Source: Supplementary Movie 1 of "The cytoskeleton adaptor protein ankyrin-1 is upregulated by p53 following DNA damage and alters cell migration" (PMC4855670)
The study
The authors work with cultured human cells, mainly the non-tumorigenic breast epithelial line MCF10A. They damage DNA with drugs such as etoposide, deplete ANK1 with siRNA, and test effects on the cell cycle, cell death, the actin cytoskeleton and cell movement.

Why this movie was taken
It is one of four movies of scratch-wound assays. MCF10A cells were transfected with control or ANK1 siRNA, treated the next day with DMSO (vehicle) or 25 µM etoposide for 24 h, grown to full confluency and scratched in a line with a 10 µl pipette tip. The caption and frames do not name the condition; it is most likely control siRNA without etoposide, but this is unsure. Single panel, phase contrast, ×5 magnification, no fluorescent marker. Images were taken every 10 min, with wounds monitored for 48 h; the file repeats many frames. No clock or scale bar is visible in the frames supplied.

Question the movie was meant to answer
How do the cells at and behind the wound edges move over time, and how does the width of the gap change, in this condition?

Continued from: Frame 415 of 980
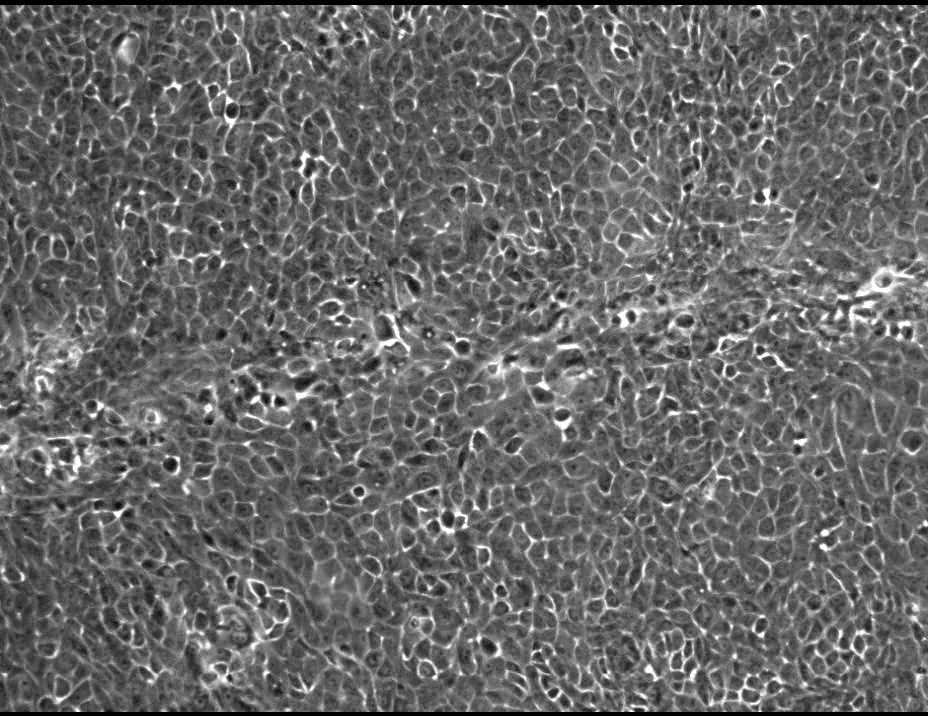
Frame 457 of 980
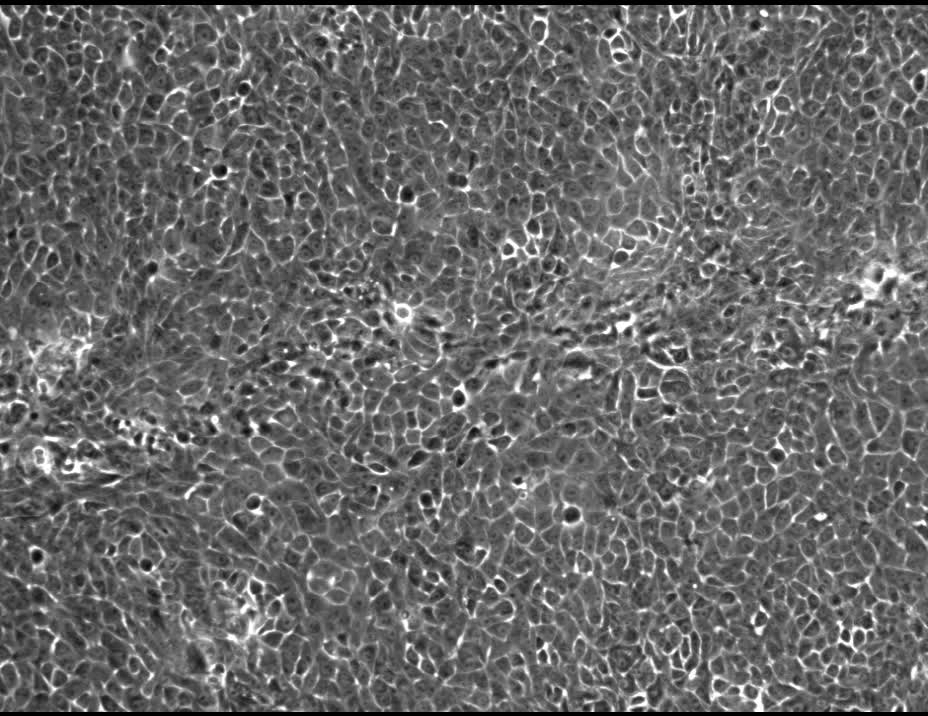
The healed sheet is turning its seam into cobblestone epithelium, with rounding and respreading now scattered across both former sheets. Over about two hours, much of the right seam loses its bright, aligned tract as polygonal cells settle along its lower side; elongated cells persist near the centre and the far left stays disordered. The remodelling probably combines junction tightening, tension equalisation and cell addition.

The left seam cluster rounds up strongly, shows paired bodies, then flattens within about an hour, as respreading daughters would. At the right end, the large round cell stays spherical for about an hour and a half, then cleaves into two similar bodies that begin to lose their halos, so it was very probably a mitosis, though a slow one. A doublet deeper in the lower sheet flattens early, and dark round cells newly appear well away from the seam, including an adjacent pair in the upper sheet. Proliferation is therefore not confined to the wound, though some of these cells may be dying.

At the central seam, a bright round cell ends up ringed by radially pointing neighbours. In other crowded epithelia that rosette accompanies extrusion, but mitosis remains possible.

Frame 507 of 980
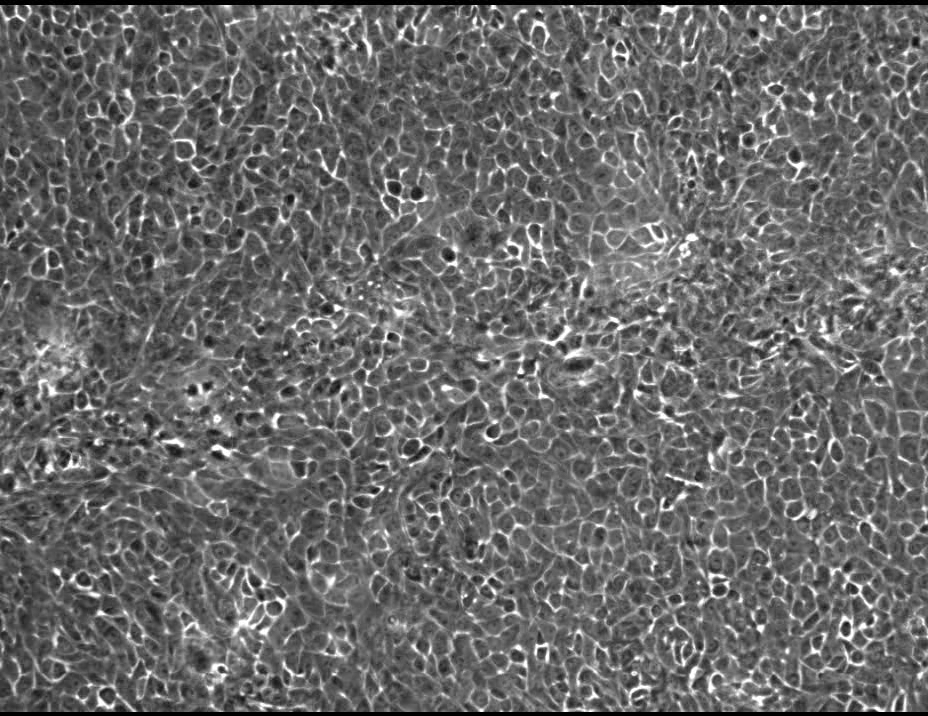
The healed sheet is easing the most crowded parts of its seam into flat epithelium, while probable divisions continue nearby. Over about two and a half hours, the central rosette's round cell becomes irregular within roughly 50 minutes and its radial neighbours settle into polygons, leaving small bright specks. Extrusion and division both remain possible. At the right end, the two bodies from the cleaved round cell respread and become low, aligned cells, as daughters would. Patches of small, irregular cells still mark the old seam.

Below the left seam, one cell stays rounded for over an hour, then splits into two bodies that flatten almost at once, a clear probable mitosis. In the left seam, a dark body inside a broad cell has just given way to two, probably separating chromosomes or daughters. Beside the spread patch in the upper sheet, bright fragments appear among converging cells and persist, which fits a dying cell being extruded better than division.

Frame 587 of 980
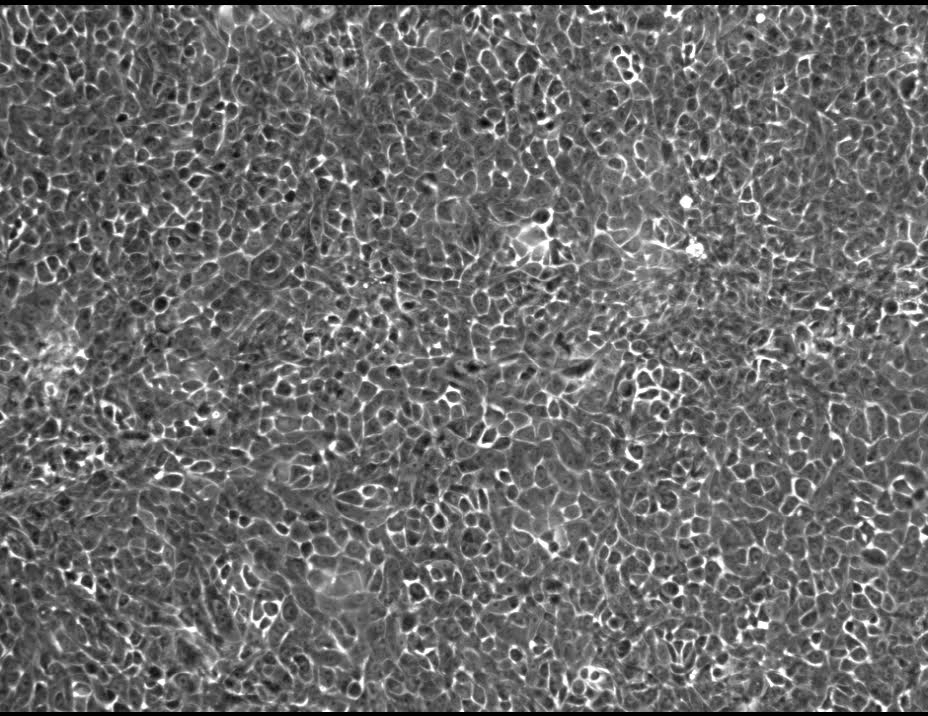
The healed sheet keeps smoothing its seam into cobblestone epithelium while apparently shedding a few cells. Over about four hours, if the file spans 48 h, small irregular cells along the left and central seam give way to clearer polygons, as expected if junction tension is evening out. The far left and right end remain less ordered.

Beside the spread patch in the upper sheet, the bright fragments persist, and a second bright body rises next to them midway and becomes compact and round. Neither respreads, which strengthens the case for dying cells being extruded, though death is not labelled.

Division probably continues: strongly haloed cells at the central seam flatten within about 40 minutes, and just below, a dark rounded cell becomes adjacent bodies that then blend in. A cluster that rounds up right of centre has not fully flattened.

Small pale areas also appear, one left of the upper spread patch and others in the lower sheet. They could be thinly stretched cells or local gaps or lifting.

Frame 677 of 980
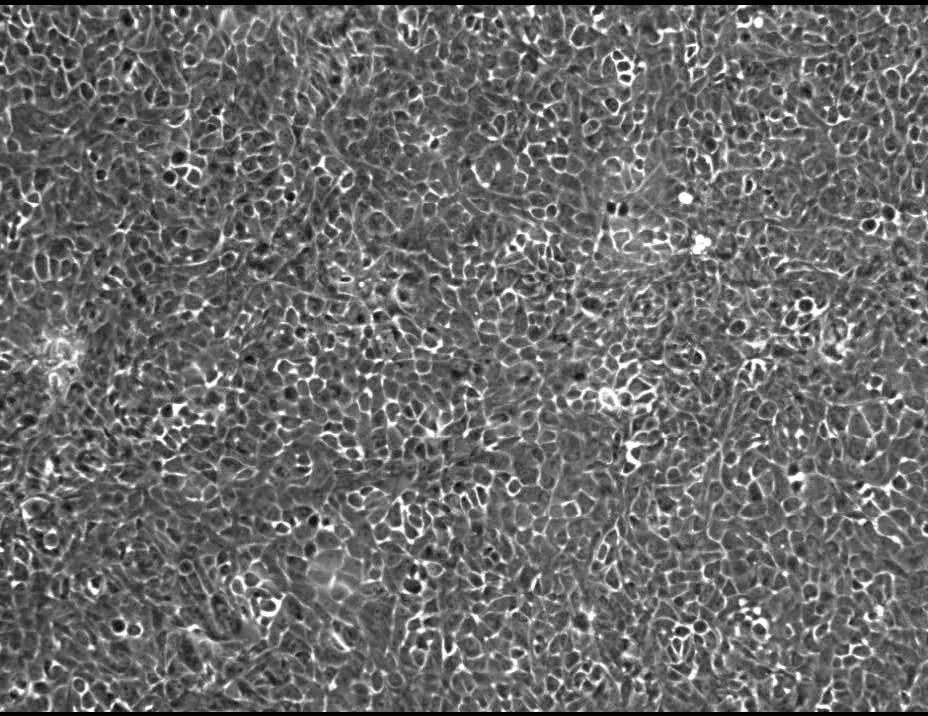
The healed sheet is now in slow turnover: probable divisions and shedding continue while neighbours even out thin places, with no net advance. Over about four and a half hours, if the file spans 48 h, the pale area left of the upper spread patch shrinks steadily until cells occupy it. That fits a thin or poorly attached spot being reclaimed by crowding, whereas the pale area in the lower sheet persists.

Right of centre, the cells stay thick and haloed throughout, and another bright rounded body rises beside them and remains. This lasts too long for one mitosis, so local heaping or extrusion is more likely. The bright bodies near the upper patch still do not respread, supporting shedding of dying cells.

Elsewhere, rounded cells at the right end flatten within about 45 minutes, as mitotic cells would. Dark adjacent bodies newly appear in the upper patch and lower left, probable recent divisions. The far-left seam remains disordered.

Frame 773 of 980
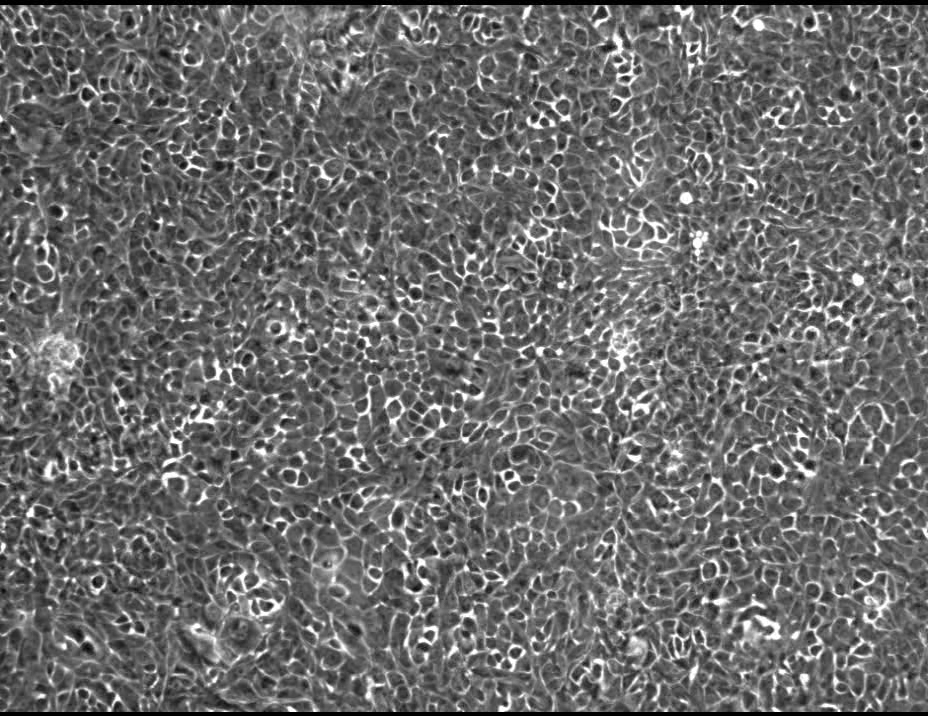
The healed sheet is becoming more tightly packed at its centre while turnover continues elsewhere. Over about four and a half hours, broad and irregular cells along the central seam give way to smaller, sharply outlined polygons. This probably reflects division in a confined layer plus junctional tightening.

The dark pair in the upper patch blends in within about 45 minutes, as young daughters would. Other dark round cells appear and vanish just as quickly, while a new pair sits below the central seam, so some cells probably still divide.

Right of centre, the thick, haloed cells stay in place, but the bright round body among them comes loose. It holds its position for about two hours, then shifts in abrupt steps over about four cell diameters toward the former upper sheet and turns granular. Cells anchored in an epithelium do not move like this, so it is most likely an extruded cell lying on top; in other epithelia crowding triggers such extrusion (PMC12571905). Beside the upper patch, the bright cluster breaks into smaller bodies, fitting apoptotic fragmentation, and another bright body appears to the right and persists. The lower pale area is now partly reclaimed, but others appear, so local thinning or lifting recurs. The far-left seam remains disordered.

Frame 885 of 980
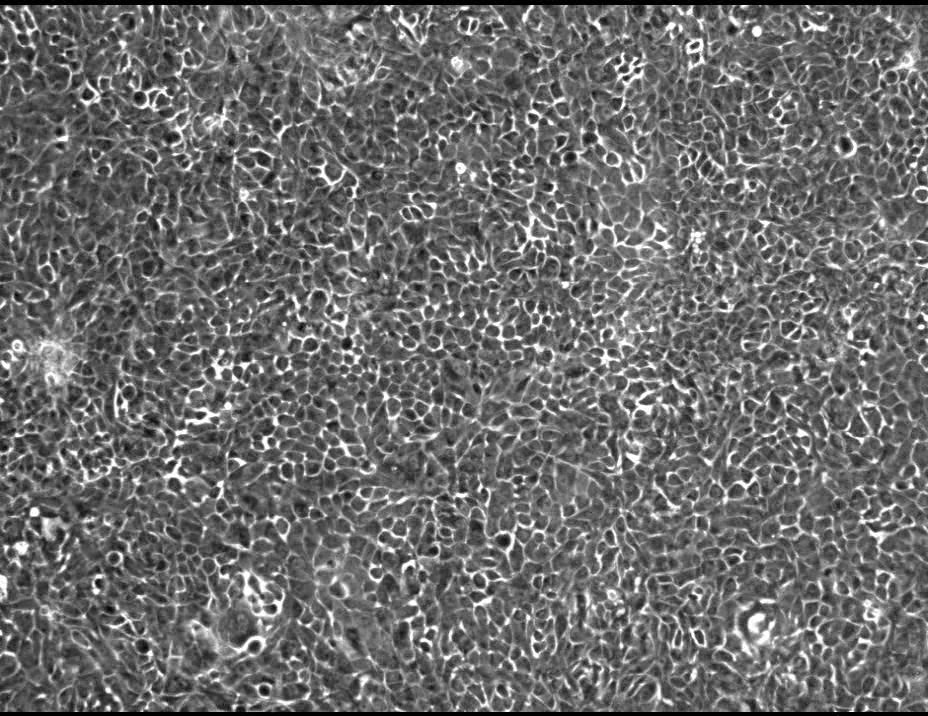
The healed sheet is extending its tightly packed, cobblestone centre while keeping up slow turnover, with no net advance. Over about five and a half hours, small polygons spread from the central seam toward the former upper sheet, as continued division in a confined layer plus junctional tightening would produce. Several dark, haloed cells round up there and are gone within about 55 minutes, fitting mitosis. A small pair of adjacent cells persists for about three hours, possibly daughters held by crowding.

Right of centre, the loose bright body jitters by about a cell width, then gradually fades to a pale patch over small polygons, leaving no hole. That fits a shed cell breaking down or floating off above an intact layer; some haloed cells where it arose are still in place.

Two bright round bodies in the right part of the upper sheet sit still for hours, then vanish late, as loosely attached extruded cells would when they float off. New ones collect at the far-left lower edge and persist. In the upper sheet, a rounded cluster gives way to a bright body with specks, perhaps a dying cell.

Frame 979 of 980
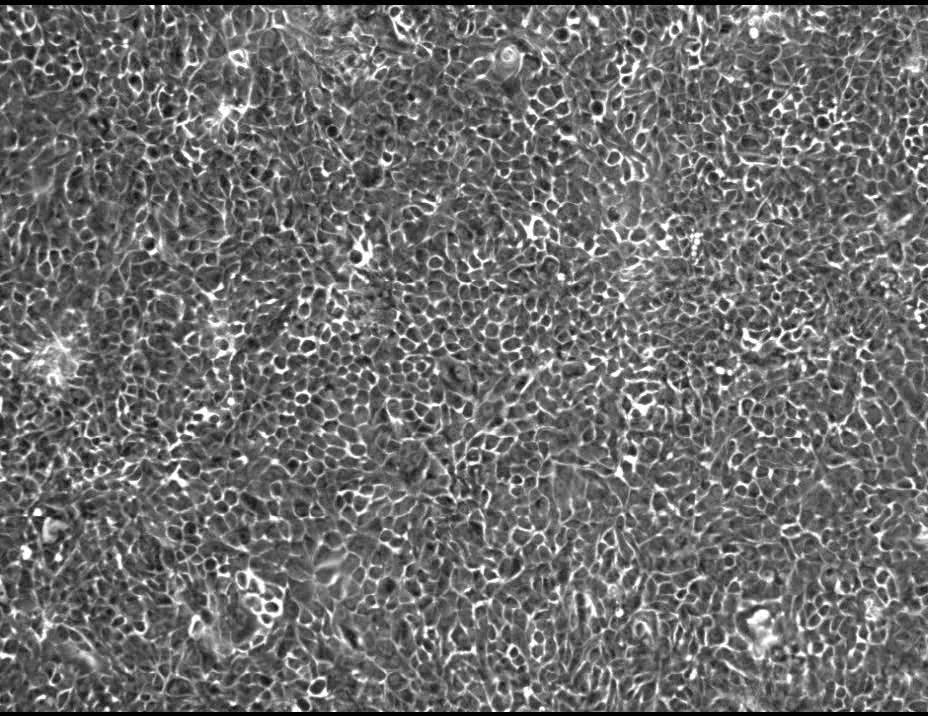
The healed sheet ends the movie as crowded, cobblestone epithelium in slow turnover, with no gap reopening in the roughly 30 hours since closure, if the file spans 48 h. Over this last four and a half hours, small polygons still fill the central seam. Dark rounded cells in the left upper sheet, and haloed clusters elsewhere, appear and flatten within about 45 to 90 minutes, as mitosis and respreading would look.

In the left seam, a bright body rises among radially pointing neighbours and persists for about three hours while losing its glow. That is long for mitosis and fits slow extrusion or local heaping. The speckled body in the upper sheet vanishes without leaving a hole, as a shed dying cell would. Another drifts sideways and ends as a round body ringed by a larger outline, possibly one cell engulfed by another, or debris on top.

The lower pale area is largely reclaimed late on; the far-left seam keeps its radial disorder. Continued probable division fits an etoposide-free culture, but cannot reveal ankyrin-1 status.

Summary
MCF10A sheets close a scratch as collectives: edge cells crawl on flat protrusions, followers stretch behind them, and the margins stay connected, presumably through junctions. The file holds 289 different images, so at one per 10 minutes it spans 48 h. Advance began at once and accelerated, the gap narrowing about twice as fast by 9 h as at the start; about a third had closed by 6 h. By 10 h the lower sheet had formed a multicellular finger, and by 11.5 h it and a nearby shoulder had met the upper sheet. The gap then split into openings that sealed outward from these contacts, with one main opening left by 14 h and bare substrate covered by about 17 h.

Cell bodies filled most of the seam over the next hour. Brief heaping and rounding followed, and both sheets still converged by about a cell diameter over five hours. Irregular seam cells then gave way to small cobblestone polygons. Probable mitoses (rounding, cleavage into two, respreading) were present deep in both sheets from the first hour and continued to the end, alongside likely shedding of a few cells. Migration closed the wound, while division probably repopulated it. Actin, junctions and ankyrin-1 are all unlabelled.

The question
The movie clearly answers how this culture closes. Edge cells advanced as connected fronts, with cells many rows behind elongating and following (frames 125 and 209). The gap fell from fifteen to twenty cell diameters to about two thirds by frame 125 and roughly half that by frame 209. It then closed unevenly by bridging (frames 237 to 337) and sealed by frame 357, without reopening.

The condition is unnamed, but the companion movies narrow it. Movie 2 has equally small, packed cells and closes at about 22 h. Movies 3 and 4 have larger cells, showed no division in a patch where this movie showed about five in three hours, and still have roughly 6% and 73% of their gaps open at 48 h. Movies 3 and 4 are therefore very probably the etoposide pair, and this movie is almost certainly a vehicle culture. Which siRNA it received is not shown; being the faster of the dense pair fits control, but single movies with different starting widths cannot prove an ankyrin-1 effect.

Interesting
First, the lower sheet's finger advanced while the concave edge beside it slowed almost to a stop, setting where closure finished (frames 173 to 337). In MDCK gaps, concave edges with actomyosin cables moved fastest (PMC4510701), so this stall argues against an effective purse-string here; stretch, poor grip or weak protrusion remain guesses. Laser cutting the edge, traction-force maps and labelled actin and myosin would separate these.

Second, a bright, damaged-looking patch near the upper margin travelled with its sheet, then stayed beside the far-left seam with radial disorder to the end (frames 1, 265, 381 and 979). It may be a lasting scar of dead or poorly attached cells that neighbours cannot clear. It is the same patch, but its nature is unsure. Viability dye and junction labelling would test this.

Third, crowding after closure was local: packing rose by roughly 40% at the central seam and 15% in the upper sheet, but hardly in the lower sheet (frames 357 to 885 and later). Continued convergence, division and shedding probably set this balance; one loose cell visibly moved over the sheet in steps (frames 721 to 783). Contact inhibition may act slowly. Nuclear tracking with FUCCI, YAP and caspase reporters would measure it.

